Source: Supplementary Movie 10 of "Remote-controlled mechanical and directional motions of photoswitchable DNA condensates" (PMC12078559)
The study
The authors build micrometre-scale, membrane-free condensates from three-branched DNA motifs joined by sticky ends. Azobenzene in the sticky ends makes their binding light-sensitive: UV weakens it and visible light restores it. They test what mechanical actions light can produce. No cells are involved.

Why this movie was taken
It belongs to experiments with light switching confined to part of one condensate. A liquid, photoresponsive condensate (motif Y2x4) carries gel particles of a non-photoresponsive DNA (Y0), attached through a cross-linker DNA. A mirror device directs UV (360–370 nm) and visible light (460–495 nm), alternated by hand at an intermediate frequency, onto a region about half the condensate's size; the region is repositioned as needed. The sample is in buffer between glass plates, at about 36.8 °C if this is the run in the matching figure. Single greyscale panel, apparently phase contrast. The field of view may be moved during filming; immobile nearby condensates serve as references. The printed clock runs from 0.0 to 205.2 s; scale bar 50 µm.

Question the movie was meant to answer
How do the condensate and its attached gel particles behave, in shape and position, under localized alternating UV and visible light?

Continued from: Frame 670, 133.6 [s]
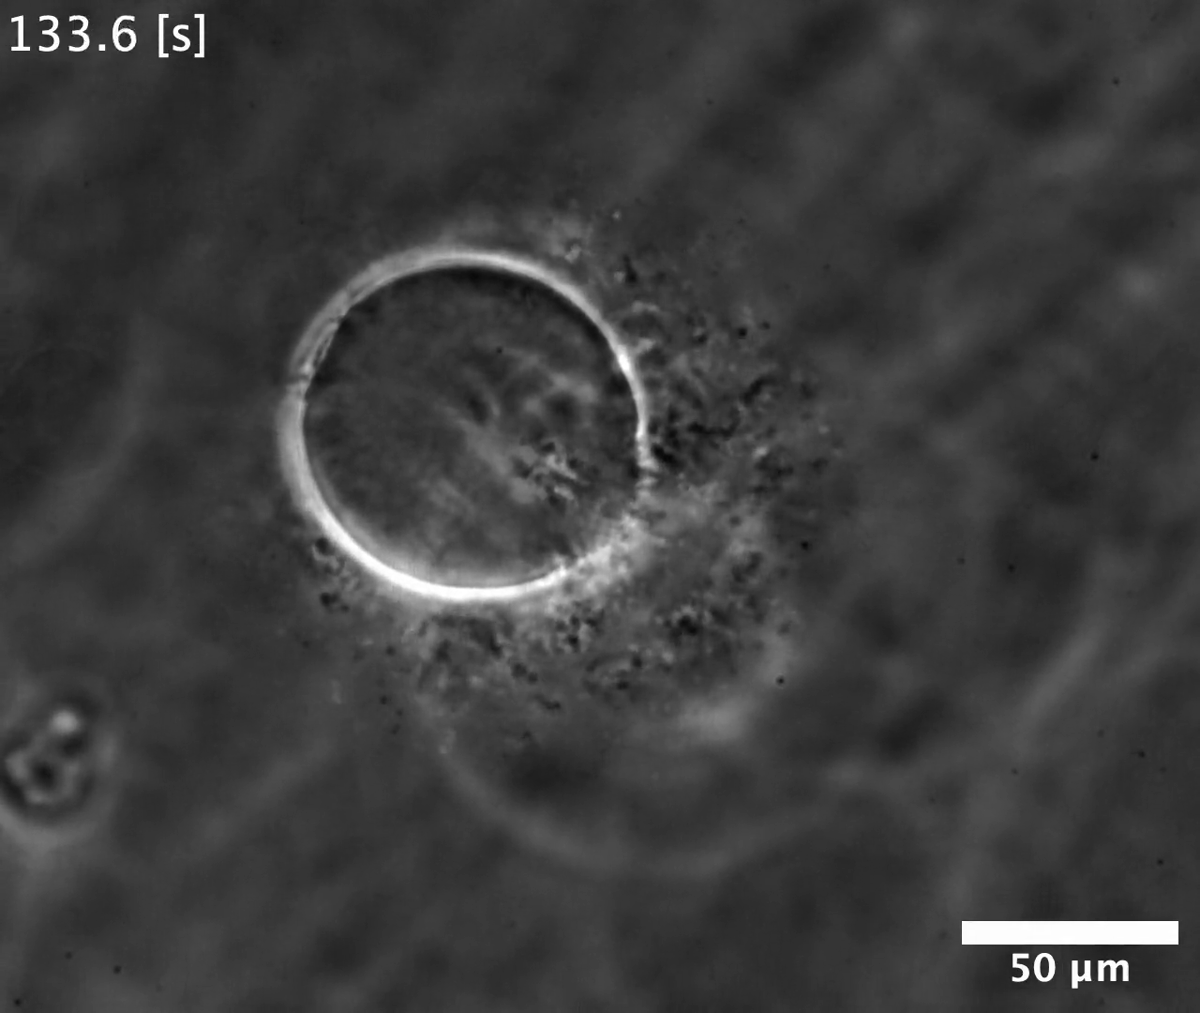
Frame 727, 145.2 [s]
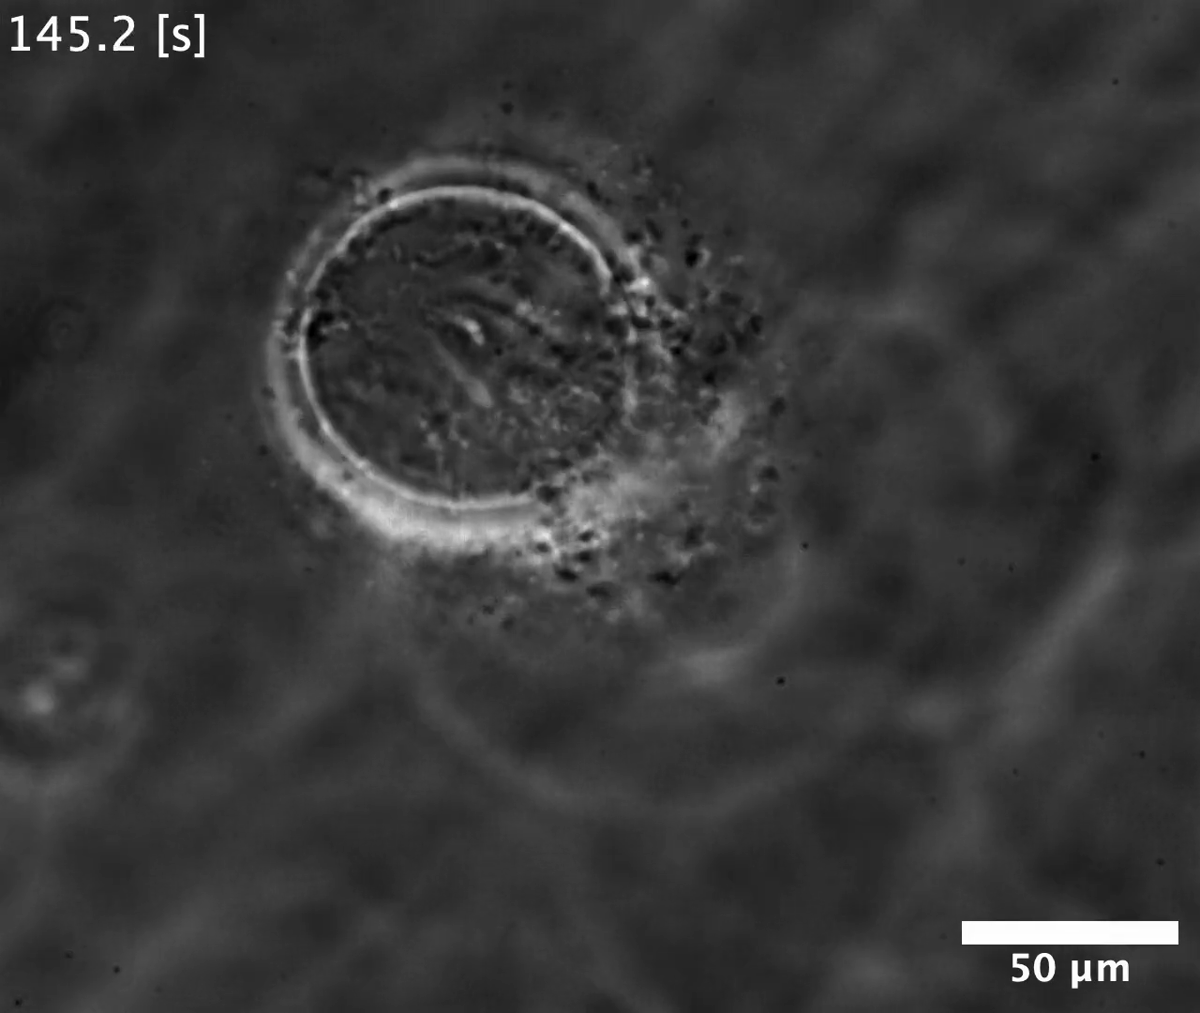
The droplet is still at rest, with no clear advance relative to the separate aggregate and no bright exposure, UV glow or clearing of the patch. The sudden new appearance by 143.2 s is a change of focus, since the aggregate blurs at the same moment. The narrower inner contour is probably a slice of the curved droplet above or below its widest level, not shrinkage.

This level shows that the resting liquid keeps traces of earlier flow. Comma- and teardrop-shaped features and fine streaks, many pointing toward the recondensed patch, lie among grains over or inside the droplet. Rebound motifs may relax and fuse too slowly to erase this texture, though strands on the surface could look similar. Streaks also form in a cargo-free droplet switched in the same way, so they need not involve gel.

A compact dark cluster now resolves at the notched trailing rim; it could be gel cargo or Y2x4 grains. The gel particles followed earlier as round bodies had moved over the interior toward the patch, and in this plane they can no longer be told from the elongated features.

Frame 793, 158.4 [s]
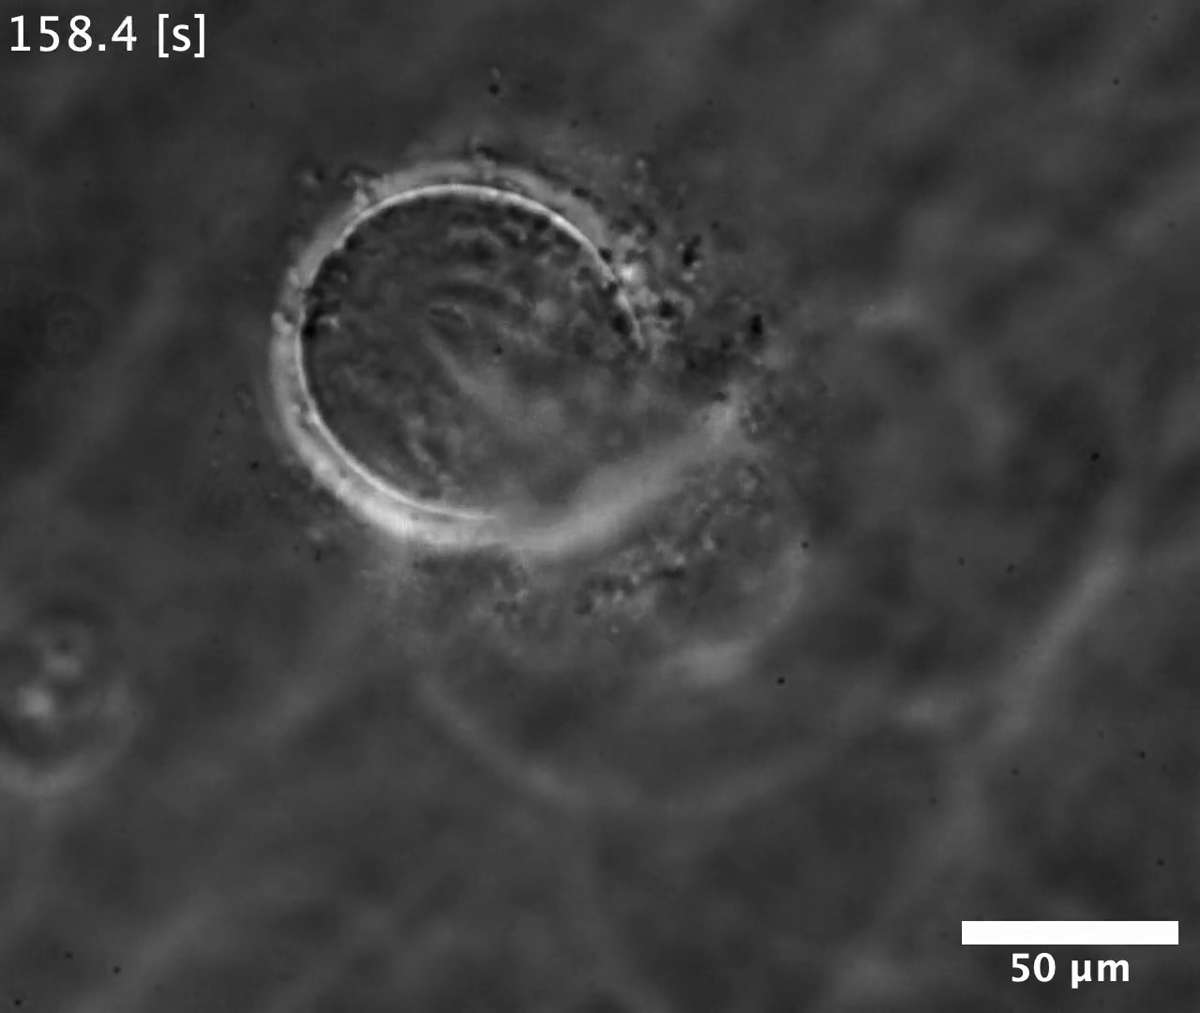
The system ends its long rest and dissolves again. Through 156.0 s the recondensed patch keeps its grains and the droplet holds its place relative to the separate aggregate, so the sticky ends evidently stay bound. The faint local glow that marked earlier UV pulses returns at about 156.8 s. By 158.4 s grains and streaks across the switched side have turned to smooth haze, and the outline is open between two clean rim ends. UV thus probably loosens even a network that had matured for tens of seconds. The lower end splays slightly outward, as if inward tension is released, and the trailing rim has already begun to recoil, by about 1 µm.

Dissolution now reaches the droplet's middle: the central comma- and teardrop-shaped features blur or fade with the grains, while several toward the cargo side persist. Non-photoresponsive Y0 gel should not dissolve, so the fading ones are more likely rebound Y2x4, though gel moving out of focus remains possible. The dark cluster at the trailing rim persists, as do remnants farther outside the gap, as expected either of gel or of Y2x4 beyond the lit zone.

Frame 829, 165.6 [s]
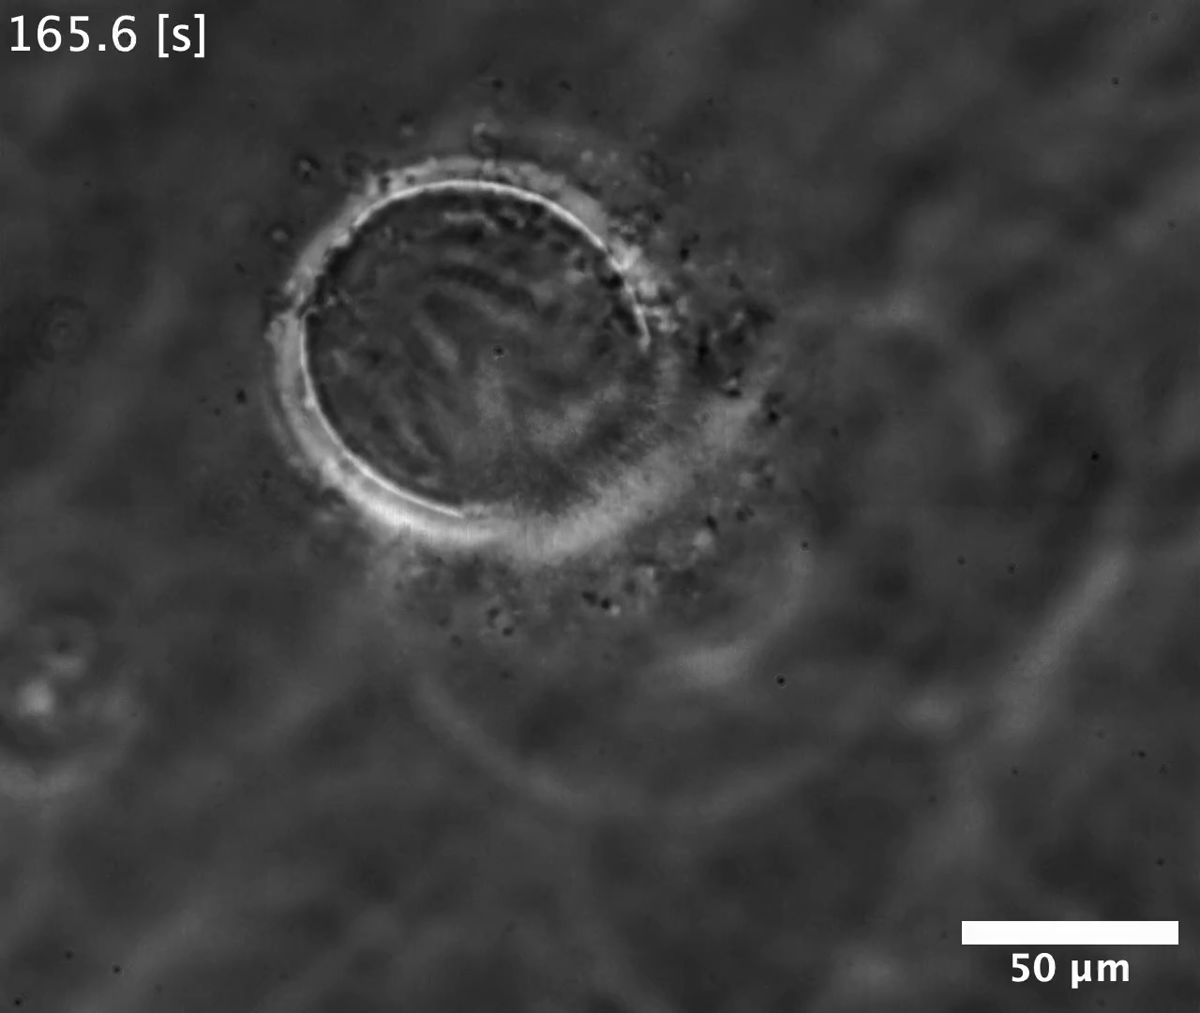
The droplet completes another leaky cycle, so the long rest has not disabled the switching. The likely UV glow has gone by about 158.8 s, but the switched side stays open and hazy, and by 162.8 s the intact rim has slipped about 3 µm toward the cargo side, with the interior features moving back along with it. After a bright exposure at 163–164 s, probably visible light, the rim has recovered most of this by 165.6 s, while the separate aggregate stays put. There is no net gain so far.

Fine grains with short radial streaks now span the gap and trace a new curved edge, and the upper rim end bends inward again. This fits trans sticky ends rebinding at many sites and tugging on the liquid.

Several elongated features toward the cargo side outlast the open phase and stand out clearly; stretched inclusions, surface strands or gel all remain possible. A small round body also appears in the open side by 160 s and stays there until the glare, so it resists UV and may be Y0 gel. The trailing-rim cluster looks paler, probably because its depth or orientation changed.

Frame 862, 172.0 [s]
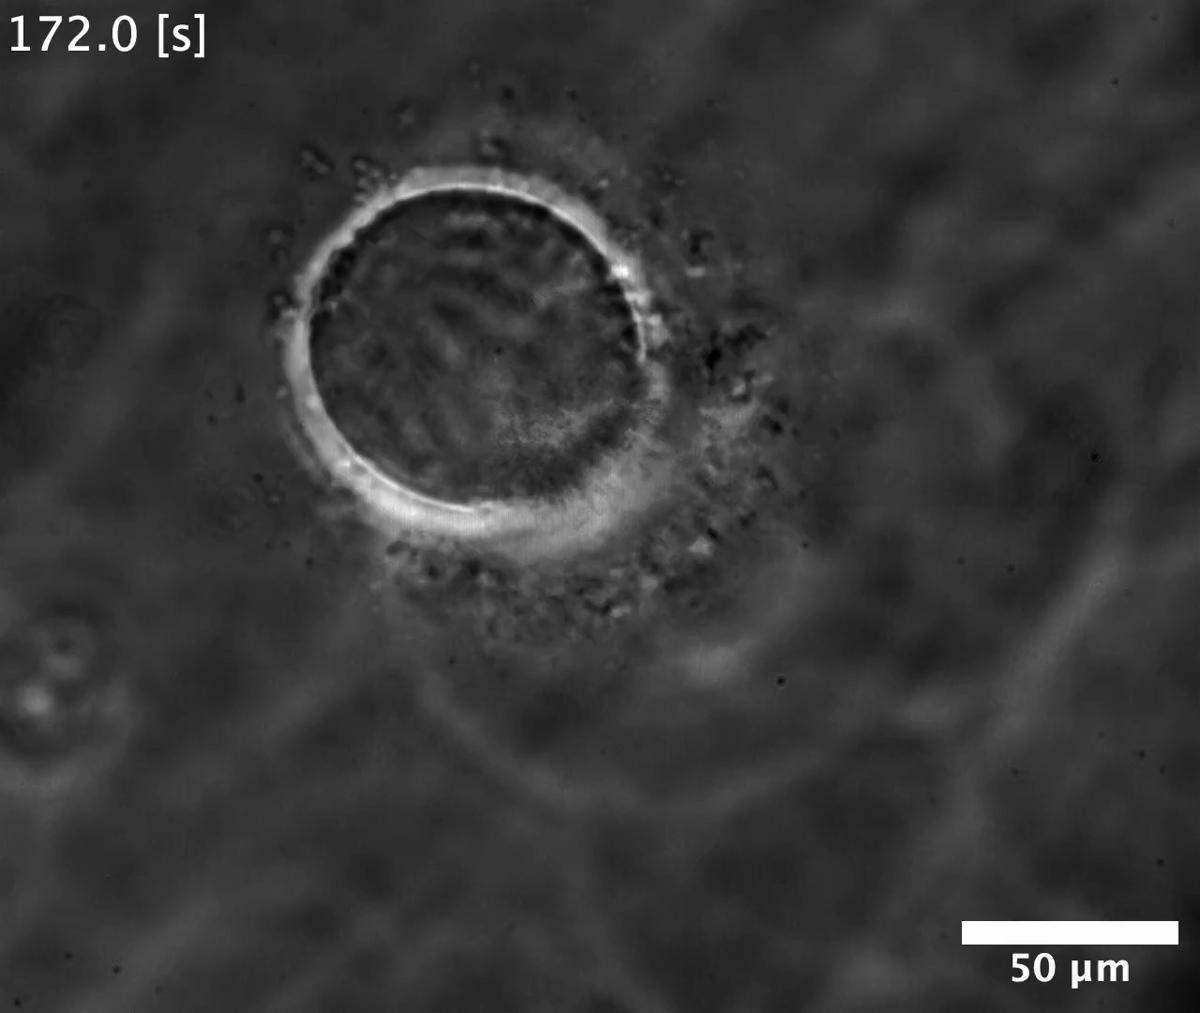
The droplet tightens more than it travels, because a second pulse, probably of visible light, arrives while its patch is already recondensed. Little changes to 166.8 s, but after the bright exposure at about 168–169 s the intact rim lies only about 1 µm further toward the switched region, while the separate aggregate stays put. The larger change is in the patch, whose outward-sloping edge has drawn in by 170.0 s and now curves between the rim ends, nearly closing a rounder, smaller outline. More trans sticky ends have probably formed, and the denser network contracts or its interface regains tension and rounds up. From 170.0 to 172.0 s the droplet is nearly still.

The grains outside the gap are more distinct and numerous, probably motifs that bound one another before rejoining the droplet. The interior streaks soften and the notched trailing rim changes contrast, but a focus shift could explain both; gel cargo cannot be identified in this plane, so its attachment is not tested here.

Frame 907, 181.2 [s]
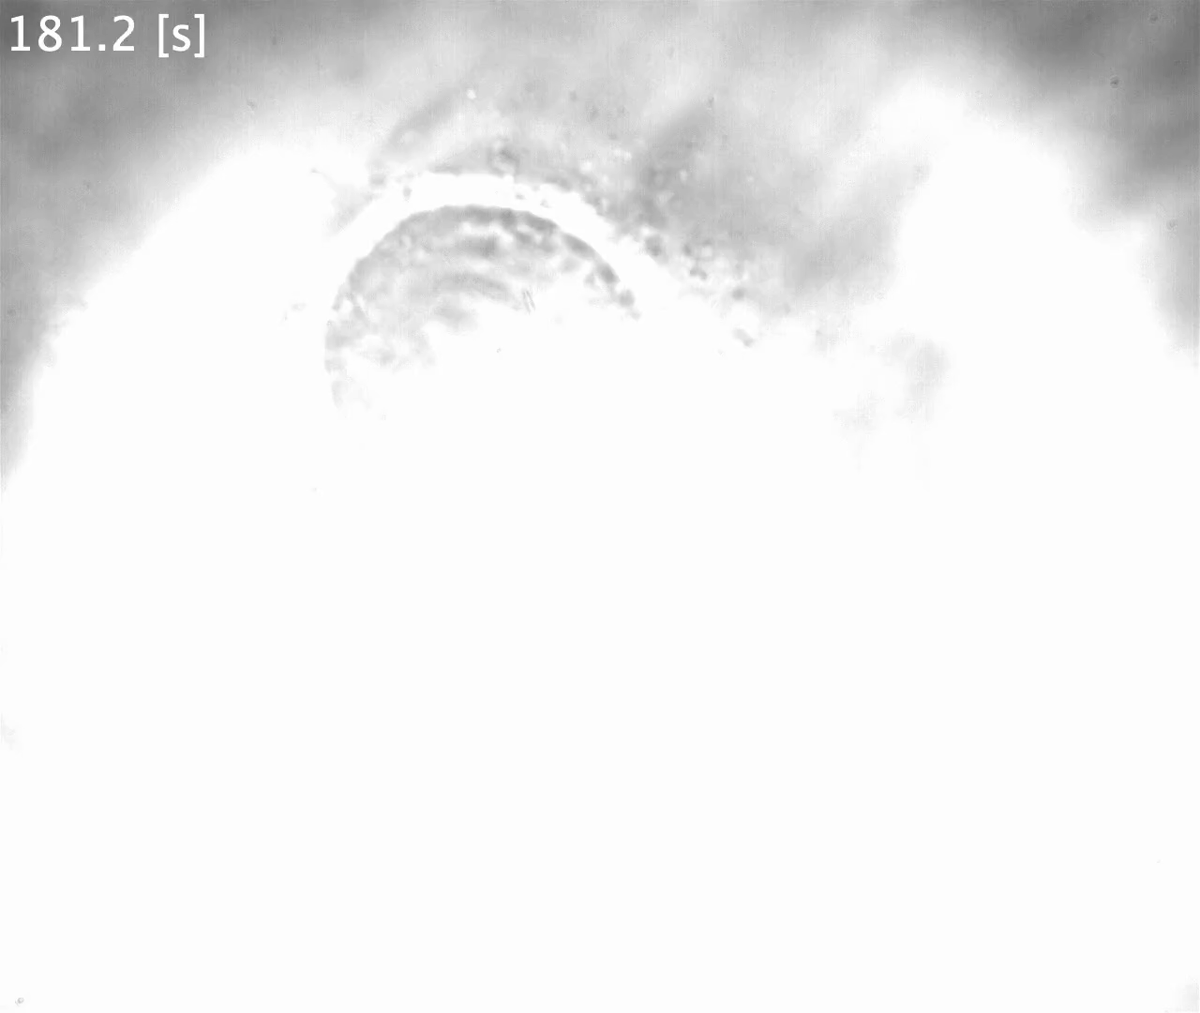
The droplet's patch dissolves once more, and this time the droplet moves forward while it dissolves. A faint local glow, the likely UV pulse, lasts from about 174.8 to 176.6 s. The patch begins to smooth at 175.2 s, and by 176.8 s the outline has opened and both rim ends straighten. From 174.4 to 178 s the intact rim and the features inside it shift about 2–3 µm toward the switched side, relative to the separate aggregate, so the whole body moves rather than just shrinking. In earlier cycles the open droplet slipped the other way. Perhaps dissolving the patch now releases a barrier of rebound grains, or outflow draws the liquid along; the movie does not decide.

Many grains beyond the gap fade as well, so those Y2x4 remnants still respond to light; a few clumps by the upper end survive. A smooth, almost straight band remains across the open side, perhaps a shallow gradient of unbinding motifs at the edge of the UV-lit zone.

A small dark body appears in this band, near where a round body lay in the last open phase, and drifts about 8–10 µm outward by 179.6 s, which suggests outflow as material disperses. It could be loose gel or an undissolved remnant. At 181.2 s a bright exposure, probably visible light, begins the rebinding phase and hides the patch.

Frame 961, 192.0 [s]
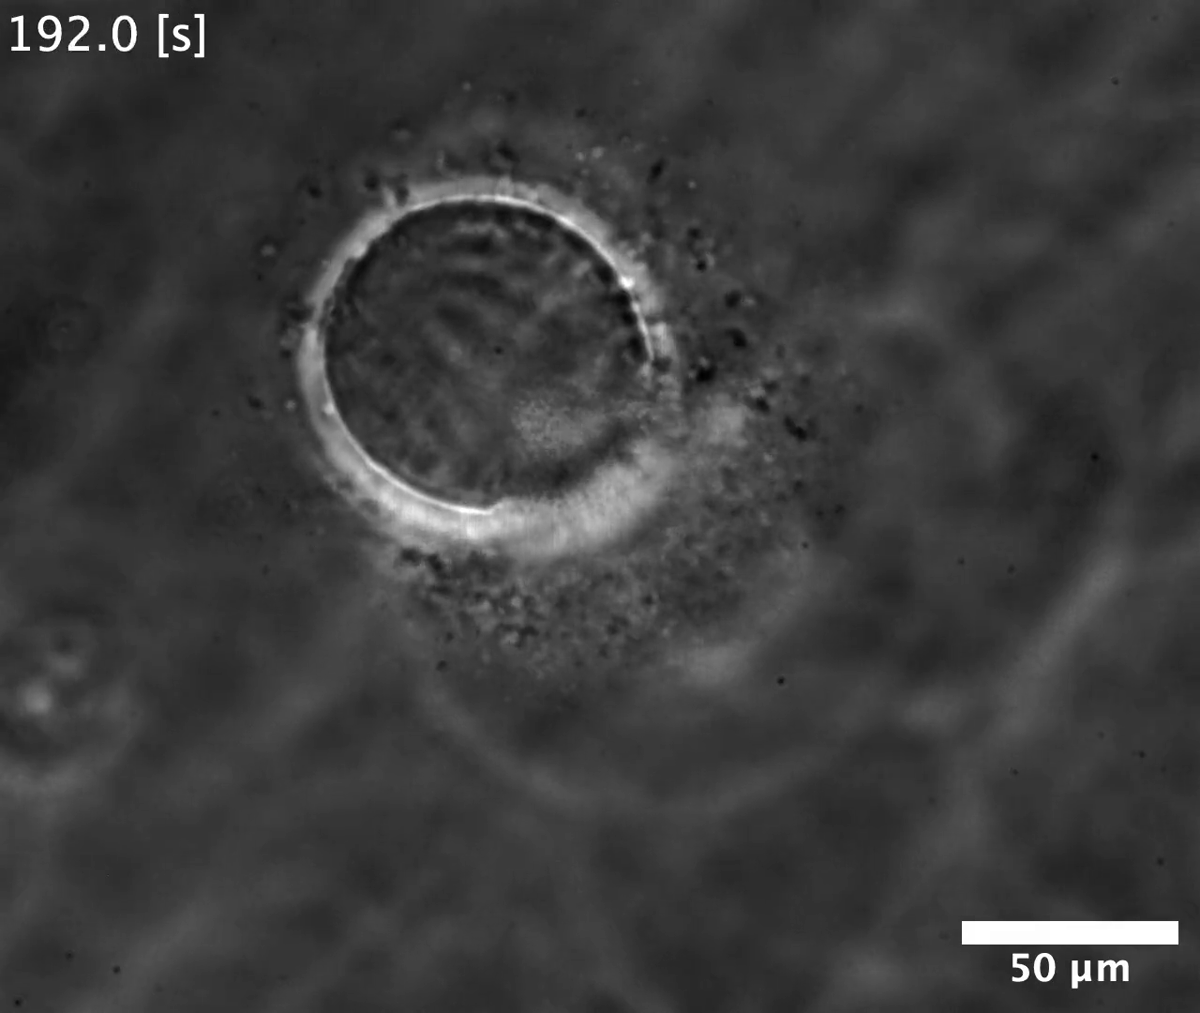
The liquid recondenses with hardly any travel, so rebinding alone does not guarantee a forward step. At 183.2 s, after the first bright exposure, the upper cut end has already bent inward and faint grains appear, but the switched side is still mostly smooth and open, with an almost straight band across it. No UV glow comes between the two exposures, so rebinding had simply not gone far. After a second exposure at 184.8 s, probably visible light, fine granular material fills the space outside the gap and speckles the droplet near its upper cut end by 186.4 s. Trans sticky ends have probably rebound at many sites at once.

The band now curves inward to give a rounder edge. The intact rim gains only about 1 µm across the first exposure, loses part of it by 186.8 s and then stays put relative to the aggregate. The new network may be too loosely coupled to the liquid to pull it. The dark body that had drifted outward lies back at the inner edge of the band by 183.6 s, probably drawn in with the recondensing material.

From 186.4 to 192.0 s the droplet is nearly still while the outer grains become slightly more distinct, as if sticking together.

